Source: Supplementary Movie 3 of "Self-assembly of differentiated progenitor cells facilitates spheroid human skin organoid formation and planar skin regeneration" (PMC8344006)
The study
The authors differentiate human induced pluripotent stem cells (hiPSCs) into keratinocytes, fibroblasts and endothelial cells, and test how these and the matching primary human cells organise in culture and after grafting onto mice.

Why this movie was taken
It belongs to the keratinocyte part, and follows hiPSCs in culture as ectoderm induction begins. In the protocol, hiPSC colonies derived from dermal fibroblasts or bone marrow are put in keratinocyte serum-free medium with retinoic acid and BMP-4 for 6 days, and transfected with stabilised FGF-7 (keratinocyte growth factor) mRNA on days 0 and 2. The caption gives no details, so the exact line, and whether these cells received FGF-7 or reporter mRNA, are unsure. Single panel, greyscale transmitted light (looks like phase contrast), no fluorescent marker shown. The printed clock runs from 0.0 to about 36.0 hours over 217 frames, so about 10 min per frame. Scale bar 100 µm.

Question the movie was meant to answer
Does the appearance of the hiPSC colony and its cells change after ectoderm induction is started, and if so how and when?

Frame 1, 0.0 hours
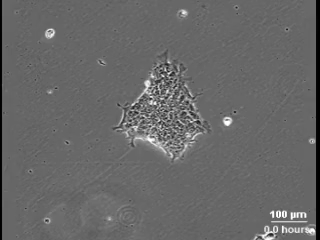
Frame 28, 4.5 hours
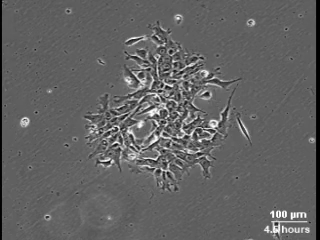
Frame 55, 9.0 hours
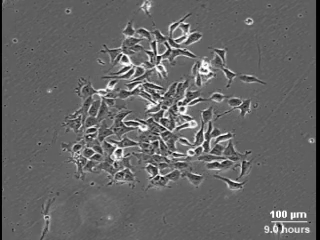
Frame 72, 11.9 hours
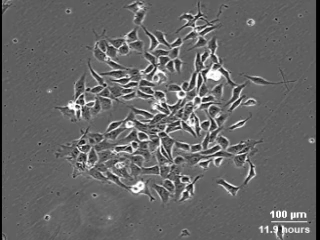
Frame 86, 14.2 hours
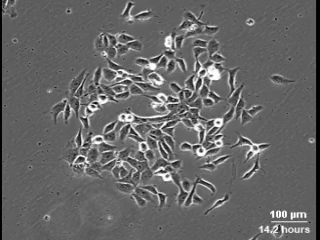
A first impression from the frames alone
The tensed colony turns into a protruding sheet almost at once, so the first sampled state may already be a transient. Seen: the margin is taut, bright and bowed inward at 0.0 h. By 1.0 h (frame 7) cells protrude all round with single outlines, and by 4.5 h they are spread and gaps are opening. Established: junction, calcium or ROCK-myosin changes act within minutes, while new fate programmes usually take longer. Inference: the medium change probably released adhesion or contractility directly. A less considered option is that the colony had been contracted by handling, cooling or transfection just before imaging, so part of the spread is recovery. The later lasting separation of cells argues against recovery alone.

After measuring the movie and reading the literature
One stem-cell colony springs open within minutes
In the one human stem-cell colony filmed at the start of skin-cell induction, area was already rising in the first ten-minute interval and nearly doubled in about 90 minutes before slowing to a steady scatter; this fits a direct physical loosening of cell contacts better than a change of cell identity, but the cause was not tested.

The tests that would decide the cause (filming before the medium switch, mock exchange, calcium add-back, junction reporters) do not exist here, and only one induced colony could be measured over time (1 of 1). What follows separates what is seen from what is inferred.

A human stem-cell colony normally behaves as one taut sheet with a contractile rim anchored by large adhesions (PMC6802214). Frame 1 looks like that: bright edges bowed inward, packed cells. It then opens. Area rises 12% in the first interval, 40% by half an hour, 70% by one hour and 94% by 90 minutes, then more slowly. Radius growth has a fast part of about 28 um, time constant near half an hour, and a steady part of about 6 um/h. The middle dilates too, by a measurement that recovers synthetic expansions. Fixed dust stays put. So the first frame is a transient, as the reader suspected; the movie cannot show what preceded it.

Three facts bear on the cause. Motion is under way within ten minutes, too soon for a new fate programme (established) and before FGF-7 protein is plentiful. In the companion movie, stamped mTeSR with GFP, the one colony measured keeps its outline over about 0.7-4 h and even contracts slightly; transfection and handling therefore need not cause lasting scatter, though labelling is too sparse to exclude a burst in the first 20-40 minutes. Inward-bowed colonies are this laboratory's usual starting point (S6B, S6C).

The best account is that keratinocyte medium, low in calcium (established, not stated in the paper), loosened contacts and released stored tension, since calcium governs cell-cell and magnesium cell-matrix binding in these cells (PMC3983606). This is inference. Growth factors could drive the slower phase, and recovery from handling may add to the first hour.

Some evidence goes the other way. In Fig 4D another induced colony is spiky at 0.3 h, but by eye it is not clearly larger at 1 h, is clumped at 12 h and is cobblestone at 70 h. The scatter may thus be neither general nor lasting. Core expansion in this movie also rises again near 7-8 h.

The paper says colonies changed 'immediately' into epithelial-like structures, without kinetics or, in what I read, a physical explanation. What is left as new is a measured time course in one colony. Its use is a caution against reading the first hour as fate change.

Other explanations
1. Recovery from contraction by handling, cooling or transfection (the reader's alternative): about 15% as main cause, about 35% as a contributor to the first 30-60 min. For: the fast part saturates like a relaxation and frame 1 is the most compact state. Against: concave, bright-edged colonies are this laboratory's ordinary look (S6B before transfection, S6C day 0), though those plates had also left the incubator; movie 2's measured colony, also transfected, does not open over about 0.7-4 h; looseness lasts to 36 h. A burst in the first 20-40 min after handling is not excluded.
2. Acute signalling from the new medium (EGF and pituitary extract, BMP-4, RA, or loss of TGF-beta/high FGF) driving motility without junction chemistry: about 17%. It could carry the steady 6 um/h phase. Against as cause of the fast phase: core dilation starts at once. Not separable here.
3. A differentiation programme, as the authors' wording implies: below 5% for the first hour, because it is too fast for new fate genes (established). S6A shows Tra-1-81 loss by day 6.
4. FGF-7 mRNA: below 3% for the first 10-30 min; first GFP is reported at 18 min and ELISA shows little FGF-7 at 1 h. Whether this colony received it is unknown.
5. Drift, zoom, focus or cropping artefact as the whole explanation: below 2%.

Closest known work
Nearest: PMC3983606 (opened): in hPSCs Ca2+ controls cell-cell and Mg2+ cell-matrix binding. Same principle; differs in using saline and trituration for passaging, not live imaging of keratinocyte induction. 
PMC8344006 (source, opened): states the immediate change; no kinetics or mechanism found. Left as new: the measured fast-then-slow expansion of one colony and its core dilation.
PMC6802214 (opened): sharp hPSC colony edges from a contractile actin fence and large edge adhesions. Explains the starting shape; release on a medium switch not seen in the passages read.
PMC8517024 (opened): myosin or ROCK inhibition changes hESC junctions and relieves hypercontractility (3 h drug). Related mechanics, different trigger.
PMC5428320 (opened): blocking E-cadherin loosens hiPSC colonies, which recompact later. Similar outcome over hours to days.
PMC10064534 (opened): edge actomyosin and migration after barrier removal, over days.
PMC9385691 and PMC3603942 (opened): RA/BMP4 keratinocyte protocols; RA gives cobblestone outgrowths; no first-hour dynamics in the passages read.
All were read by keyword, not in full. No paper found (10 searches of open titles and abstracts) with this early opening at keratinocyte induction.

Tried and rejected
Whole-patch phase correlation for drift gave nonsense shifts because floating cells dominate; replaced by fixed-dust matching. Two landmarks there were unsuitable: a faint speck lost its match, and the point at x=313 sat on the uniform border.
Interior texture period as a cell-size measure (8.0 -> 11.0 um) is noisy and not used.
Movie 2's hull before frame 10 grows only because more cells become visible, so it was discarded. A first pair-distance test had only 6 seeds and was repeated with 10-37 seeds and a later positive control; local-maximum tracking can still jump to a brighter neighbour.
The second colony in the main movie is cut off and hidden by the clock. Movie 1 is irrelevant.
Not done: measuring colony area in Fig 4D (judged by eye), refitting without frame 1. The call limit was reached.

